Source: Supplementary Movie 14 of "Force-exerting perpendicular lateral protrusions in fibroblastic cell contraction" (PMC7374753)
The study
The authors film elongated fibroblastic cells in aligned fibrous surroundings, mostly suspended nanofibers that also act as force sensors, and study how cells interact with nearby fibers and what forces they exert.

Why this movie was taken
It replaces the engineered fibers with a more physiological setting. A naive fibroblastic cell is cultured within a cell-derived matrix (CDM) made by pancreatic cancer-associated fibroblasts (CAFs), which the paper describes as anisotropic (aligned). It is a zoomed, single-panel live view, described as 6 h long with one frame per 15 min; frames are repeated in the file. The image is green with a grey relief-like appearance; the text does not say what the green reports or which microscopy mode was used. The first and last frames show no clock, scale bar or labels. The species of the cell is not stated.

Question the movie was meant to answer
How do the shape and edges of a naive fibroblast change over time within a CAF-derived matrix?

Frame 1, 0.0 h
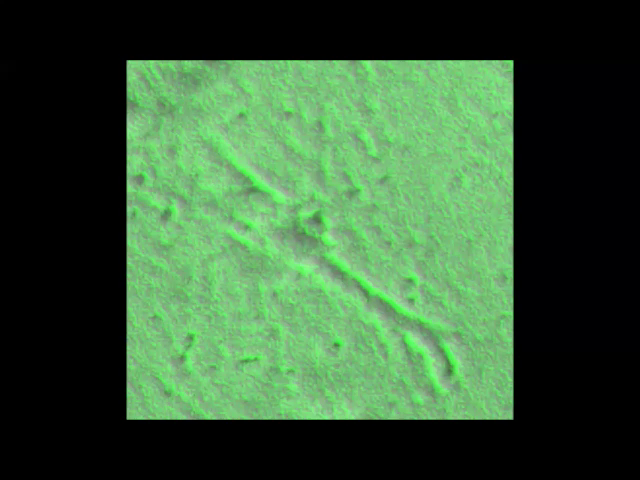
A fibroblast in an aligned matrix takes its shape from the fibers it can grip. Integrin adhesions cluster along fibers, actomyosin bundles pull between the adhesions, and the cell stretches into a spindle. The scaffold here is the fibronectin- and collagen-rich matrix that pancreatic CAFs typically lay down as parallel fibers (PMC5283834), softer and more irregular than engineered nanofibers. A naive fibroblast placed in it is both guided by the fibers and able to tug on them. The experiment asks whether the cell merely stays stretched along its axis or also works its flanks, for instance by sending protrusions sideways to neighboring fibers, and how its edges change over six hours.

At the start the cell is already spread and polarized, with long edges along one axis and one end that splits into two prongs, probably separate adhesive extensions, though matrix strands could look similar. One flank is broken: its fork-side half lies farther in than its pole-side half, and a ring-shaped relief, roughly half a body width across, fills the break. The ring is more likely a curled or cup-like membrane fold, built by actin and perhaps raised out of the matrix plane, than the nucleus, because it sits on the margin and not midway between the flanks. A circular dorsal ruffle is another possibility; on flat surfaces these rings mostly avoid the nuclear region (PMC4289068). Short ridges around the cell are probably matrix, only some of them parallel to it; relief contrast alone cannot firmly separate fiber from cell edge or give height.

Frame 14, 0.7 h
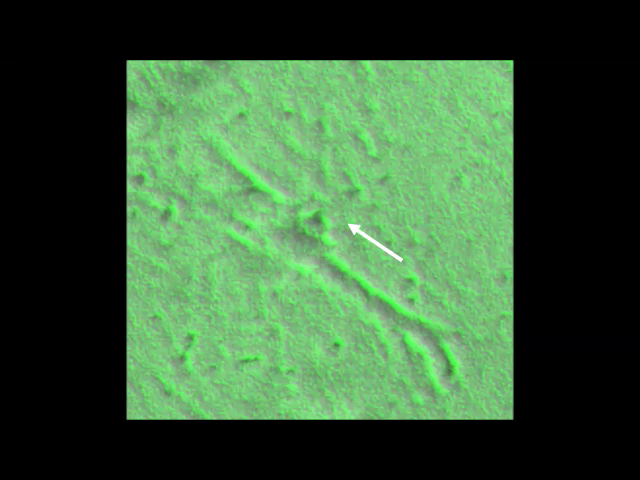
The fibroblast shows no change here: its broken flank, the ring-shaped fold and the two prongs are all the same, and so are the fine details of the surrounding matrix. A living cell on a soft, tugged matrix would normally show at least slight ruffling or fiber movement over 40 minutes. This is therefore probably one recorded moment held on screen, and it should not be read as evidence that the cell is quiescent or its adhesions stable.

What is new is the authors' white arrow, which points straight at the ring. Their legend names the structure a swirling three-dimensional twine coming out of the cell body, with its base rising out of the matrix plane. The ring is then probably a curled protrusion seen end-on or from above, already present on the flank. On suspended fibers the same authors describe membrane ruffles that condense into such dense twines, so actin would first push out a thin fold and then bundle it. A single held image cannot show the fold swirling, and its height is not measured here.

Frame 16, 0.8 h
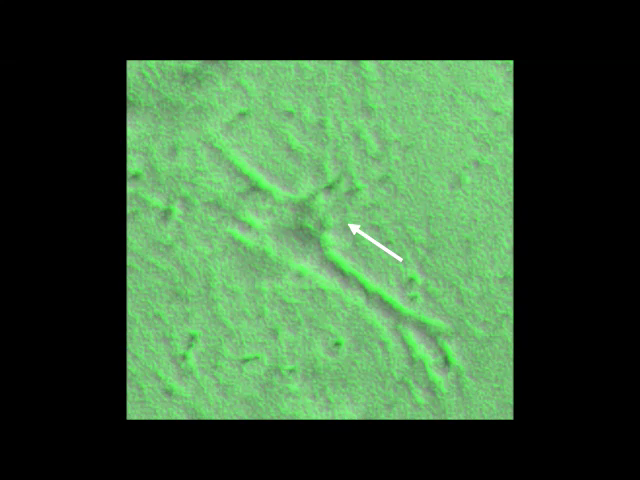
The fibroblast now carries a tapered extension where the ring stood, a change made within one recorded step. The pole-side margin turns smoothly outward at the extension's base, and the extension crosses the cell's long axis, reaching about one body width beyond the flank and ending beside short ridges, probably matrix strands. The curled fold may have swung open and begun to condense into a narrow twine, or it may have collapsed while a new protrusion grew from the same site. Either would need actin assembly, perhaps branched by Arp2/3 at first and bundled later. One step shows neither the path nor the direction of any swirl, and it is too long to give a useful speed.

The inward-curved edge at the base suggests a contractile cortex pulled between anchorages. The ridges nearest the tip hold their places as well as the rest of the matrix does, so no pull on a strand is detected, and whether the tip has attached cannot be told. The outer part is faint, possibly because it rises out of focus. The main axis and the two-pronged end largely persist, so the cell is probing sideways without giving up its polarity.

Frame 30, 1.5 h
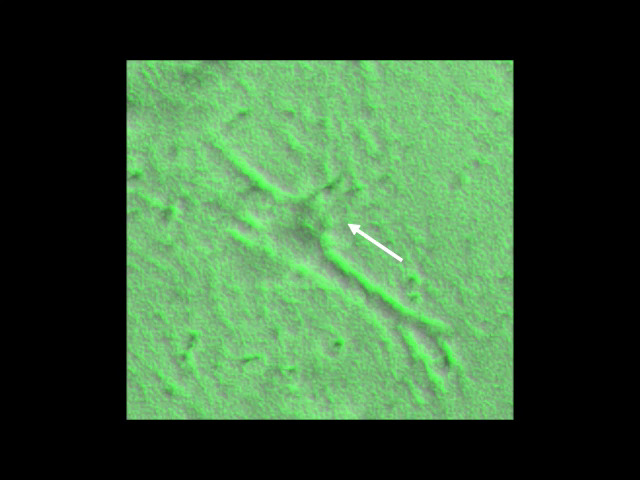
The fibroblast keeps its sideways extension and two-pronged end with no visible change, and even the fine matrix texture is identical. This is probably again one recorded moment held on screen, so it says nothing about whether the extension has anchored, stalled or begun to pull on a strand. A persistent protrusion would still be expected to show small changes at its tip or in the surrounding matrix.

Each image lasts roughly 45 minutes by the labels, against a stated 15-minute recording interval, so both the time the cell took to turn the ring into an extension and the extension's lifetime are uncertain. Twines on suspended fibers are described as changing within seconds to minutes, so much could happen between two images. The next distinct image should be more telling: a tip that thins and stays fixed on a strand would favor adhesion, withdrawal toward the flank would suggest a failed probe, and blurring without shortening would suggest that it is rising out of the focal plane.

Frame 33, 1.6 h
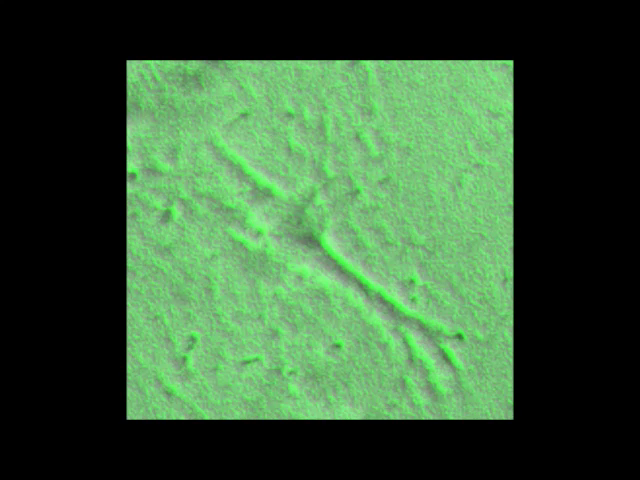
The fibroblast is remodelling its sideways extension, which has lost its tapered outer part and the sharp, inward-curved edge at its base. A blurred stub remains at the same site, reaching about half as far from the flank. The flank has not closed, so the cell has not simply returned to its starting shape, and the ring has not re-formed. The tip may have let go of a weak contact, with myosin pulling the membrane back. Alternatively, the extension may have flattened into a thin sheet or lifted out of the focal plane, where relief would be lost. The missing fixed tip gives no support to firm anchorage on a strand, though it does not exclude it.

At the forked end, the long edge of the marked flank now reaches slightly farther and ends in a compact, sharply raised tip, perhaps a small ruffle or a new adhesion site. The outer prong beside it has straightened and also reaches slightly farther. The cell is therefore adjusting its flank and pole together while keeping its long axis, but nothing here shows that one drives the other.

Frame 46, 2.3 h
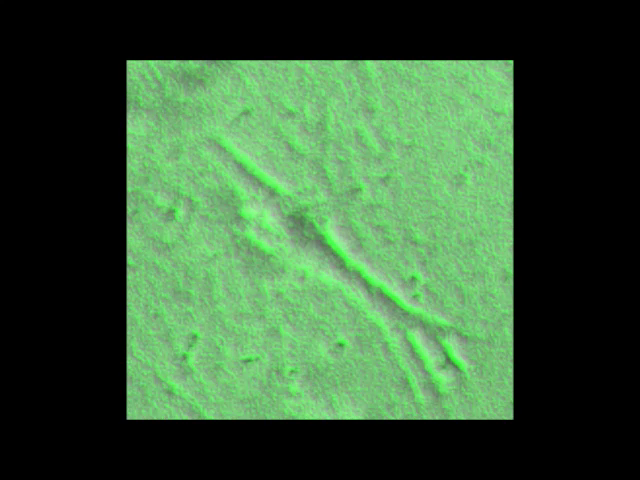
The fibroblast no longer shows a distinct sideways extension. The stub beside the thick central region is gone, and the two halves of that flank nearly meet across a blurred gap, with a small step between them. Withdrawal, probably by weak adhesions releasing under cortical tension, is the simpler reading, but a protrusion that lifted out of focus would look similar. The flank is not just being pulled flat: its fork-side half has moved outward by about a fifth of the local body width, while the opposite flank has drawn in near the narrow pole. The body may be shifting into line between its anchorages, or cytoplasm may be moving into the space the protrusion left.

At the forked pole the long edge of the marked flank has lost its compact tip and drawn back slightly, so that tip was probably not a lasting adhesion. The outer prong keeps its reach and looks bolder. A long, thin line now continues from the opposite flank toward this end, perhaps a third extension or a strand under tension. The cell has kept its main axis throughout this sideways probe.

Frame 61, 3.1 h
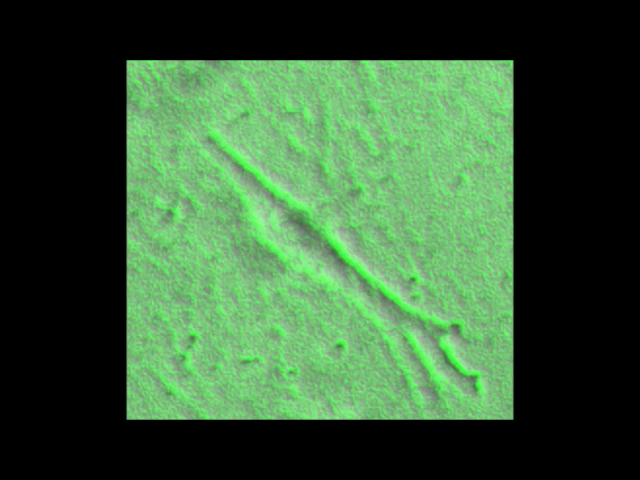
The fibroblast has closed the gap in its flank: one continuous edge now runs from pole to fork, with only a shallow kink where the ring and extension stood. A continuous actomyosin cortex under tension between the two ends would restore such an edge. No protrusion is left in relief beyond the flank, which favors withdrawal or collapse over lasting attachment to a neighboring strand, though a part far above the focal plane could be missed. The opposite flank has also smoothed, with its separate raised patches merging into one margin nearer the axis, so that side probably tightened or its folds flattened. Slightly sharper relief overall could contribute.

The cell now puts its visible outgrowth into the poles. The outer prong is longer and turns sharply at its tip. A compact tip has also come back at the fork end of the marked flank's long edge, now as a small, blunt, curled knob. These may be new leading-edge ruffles or contacts with crossing strands; a tip that recurs in one place suggests a favored spot for protrusion. The opposite, narrow pole also reaches slightly farther. The cell changed in a single image step, so neither the order of these events nor their speed can be read.

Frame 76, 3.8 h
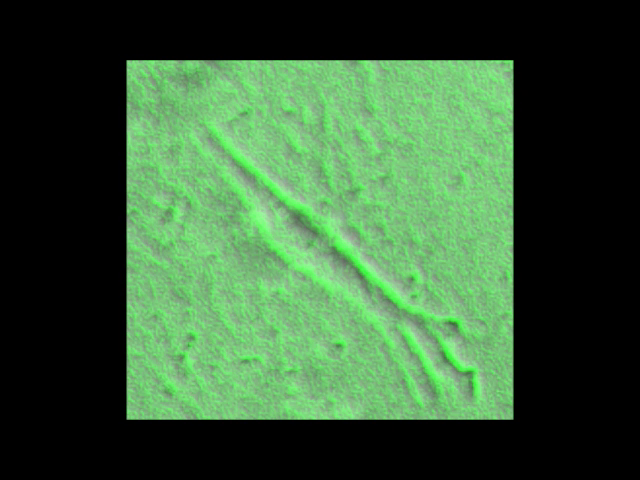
The fibroblast is lengthening at both ends, so it is stretching along its axis rather than clearly migrating one way. At the narrow pole both margins reach farther out, and at the forked pole the outer prong's bent tip has lengthened, while most nearby matrix marks hold their places. Actin assembly at the tips, with new adhesions along strands, would produce this. The knob at the fork has become a short, hooked branch continuous with the long edge, which favors a growing protrusion over a passing ruffle. The curved margin between it and the outer prong looks like membrane held under tension between two contacts, though adhesion itself is not visible.

The cleft beside the inner prong now cuts slightly deeper toward the body, probably as the membrane between the prongs draws back. The two flanks are moving in opposite senses along the cell: the fork-side half of the marked flank has shifted outward again, close to the line of its pole-side half, while the opposite flank has drawn in near the narrow pole. The body is thus probably realigning between its anchorages, with tension smoothing both margins. The marked flank shows no renewed sideways extension.

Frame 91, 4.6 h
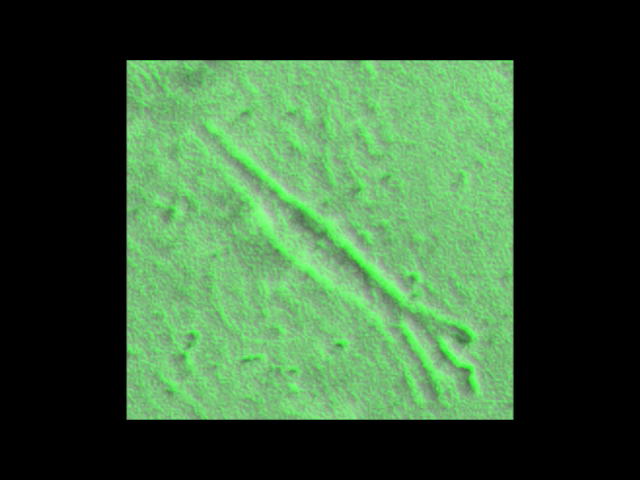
The fibroblast is now favoring one branch at its forked pole. The hooked branch nearest the marked flank has lengthened along the cell axis and ends in a rounded, curled tip, while the neighboring outer prong has kept its bend but lost a little length at its end. Actin assembly is probably extending the new branch as the outer prong's tip retracts or folds. The curl could be a tip wrapping a strand, as protrusions do on suspended fibers (PMC10497540), but no strand is resolved here. The inner prong ends in a broader, irregular tip, perhaps a ruffle. This uneven behavior qualifies my earlier picture of simple lengthening at both ends: the fork seems to be testing several paths, and the narrow pole has barely advanced.

The marked flank is straighter still, its remaining slight kink gone. It straightened by moving outward, at the kink and along the fork-side half, so cortical tension pulling inward cannot be the whole cause; the body is probably still shifting into line. The thin line from the opposite flank has become fainter and broken, so it was probably not a firmly held extension, though a focus change could also weaken it. No sideways protrusion has returned.

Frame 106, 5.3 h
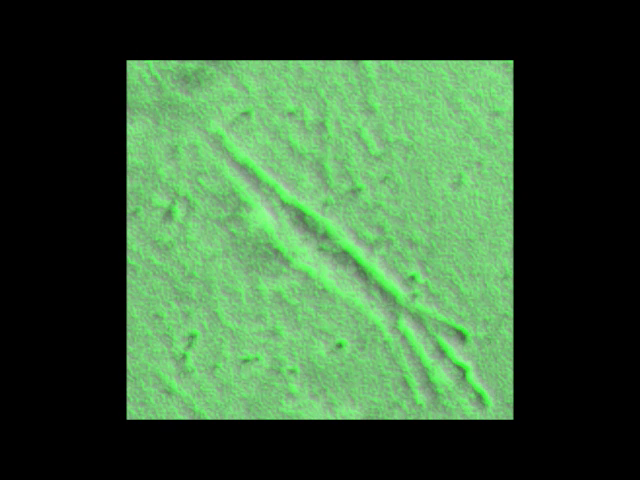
The fibroblast has switched its investment at the forked pole. The outer prong now reaches well past its earlier end, and its bent tip has swung closer to the cell axis. The hooked branch beside it has lost its curled tip and drawn back slightly. My earlier reading that the cell favored the hooked branch therefore described only a passing state. Actin assembly is probably extending the outer prong along a strand while the weaker contact of its neighbor gives way, though neither strand nor adhesion is resolved.

The thin line from the opposite flank is again nearly continuous to its end, so its fading did not mean it had been lost; it is probably a slender extension or a strand under tension. The margin at the narrow pole has shortened slightly while nearby matrix marks stay in place, which hints at a shift toward the fork, but one step cannot establish migration. The marked flank remains straight, without a new sideways protrusion.

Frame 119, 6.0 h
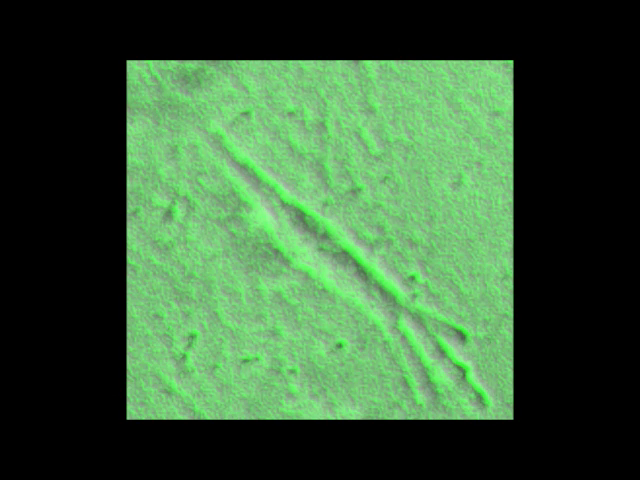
The fibroblast shows no change in this last interval: the long outer prong, the hooked branch, the straight marked flank and the surrounding matrix all match. This is probably the final recorded moment held on screen, so it cannot show whether the outer prong has anchored, or whether the slight shift toward the fork was the start of migration.

Over the whole movie, the cell made one clear protrusion from its flank, first as a curled ring and then as a tapered extension, and lost it; the flank closed into a straight edge that stayed closed. Closure came with a realignment of the body, which narrowed toward the pole and widened toward the fork. Later outgrowth was mostly at the forked pole, where branches lengthened and shortened unevenly. In this aligned matrix, the naive cell can therefore probe sideways, and perhaps upward, without losing its axis. A tensed cortex and firmer adhesion along the aligned strands would probably favor the poles, but this movie shows neither adhesions nor forces, and no neighboring strand was visibly pulled by the flank protrusion.

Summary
A fibroblast in an aligned matrix is shaped by where it adheres, by actin assembly that pushes its membrane out, and by actomyosin tension that pulls its margins in. None of these is labelled here, so I infer them from shape. At 0.0 h the cell was already a polarized spindle with a forked pole, and one flank was broken by a curled, ring-shaped fold, which the authors identify as a swirling three-dimensional twine. By 0.8 h a tapered extension about one body width long stood at that site, still present at 1.5 h. By 1.6 h it was a blurred stub, by 2.3 h it was no longer distinct, and by 3.1 h the flank was continuous with a shallow kink. It stayed closed to 6.0 h while the body realigned, narrowing toward the pole and widening toward the fork. From 3.1 h visible outgrowth was mainly polar: a hooked branch lengthened by 4.6 h then drew back, and the outer prong reached farthest by 5.3 h. Only eight distinct images exist, each held on screen. At the stated 15-minute interval they would span under two hours, so the labelled times and all rates are uncertain.

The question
The movie answers it partly. A naive fibroblast in this CAF matrix keeps its elongated shape but can send a protrusion out of its flank: the ring at 0.0 h and the extension at 0.8 and 1.5 h. The protrusion is temporary in this focal plane, shrinking at 1.6 h and gone by 2.3–3.1 h. The cell then has straight flanks and a remodelling fork (3.8–6.0 h). Relief contrast does not measure height, so the authors' reading that its base rises out of the matrix plane fits the curled, blurred look but is not shown. Ridges beside its tip did not move beyond the jitter of the whole matrix, so no pull was detected, and attachment cannot be seen. The companion movie marks lateral protrusions on another such cell, but neither movie compares another matrix, so nothing here says what is special to CAF matrix.

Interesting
First, the flank protrusion changed from ring to taper at one site (0.0 to 0.8 h). A curled ruffle may swing open and condense into a twine, or a ruffle may collapse and be replaced. Confidence is low to moderate, with one event. Three-dimensional imaging of labelled actin and membrane every few seconds would separate these and show any swirl.

Second, the flank did not straighten by withdrawal alone. Between 1.6 and 5.3 h its fork-side half moved outward into line with the pole-side half, by about half the starting local body width, as the opposite flank moved inward near the narrow pole. The body may have realigned between its anchorages, or cytoplasm may have shifted toward the fork. Confidence is good for the movement, low for the cause. Labelled myosin, paxillin and nucleus, with blebbistatin or laser cuts of the cortex, would help.

Third, the fork end of the marked flank made a compact tip at 1.6 h, lost it by 2.3 h, and regrew it as a knob at 3.1 h that became a hooked branch, curled at 4.6 h and then shortened as the outer prong extended. The tip may be wrapping a strand, as protrusions coil on suspended fibers (PMC10497540), or branches may compete for actin and membrane. Confidence is low. Three-dimensional imaging with labelled matrix, and ablation of one branch, could distinguish these.

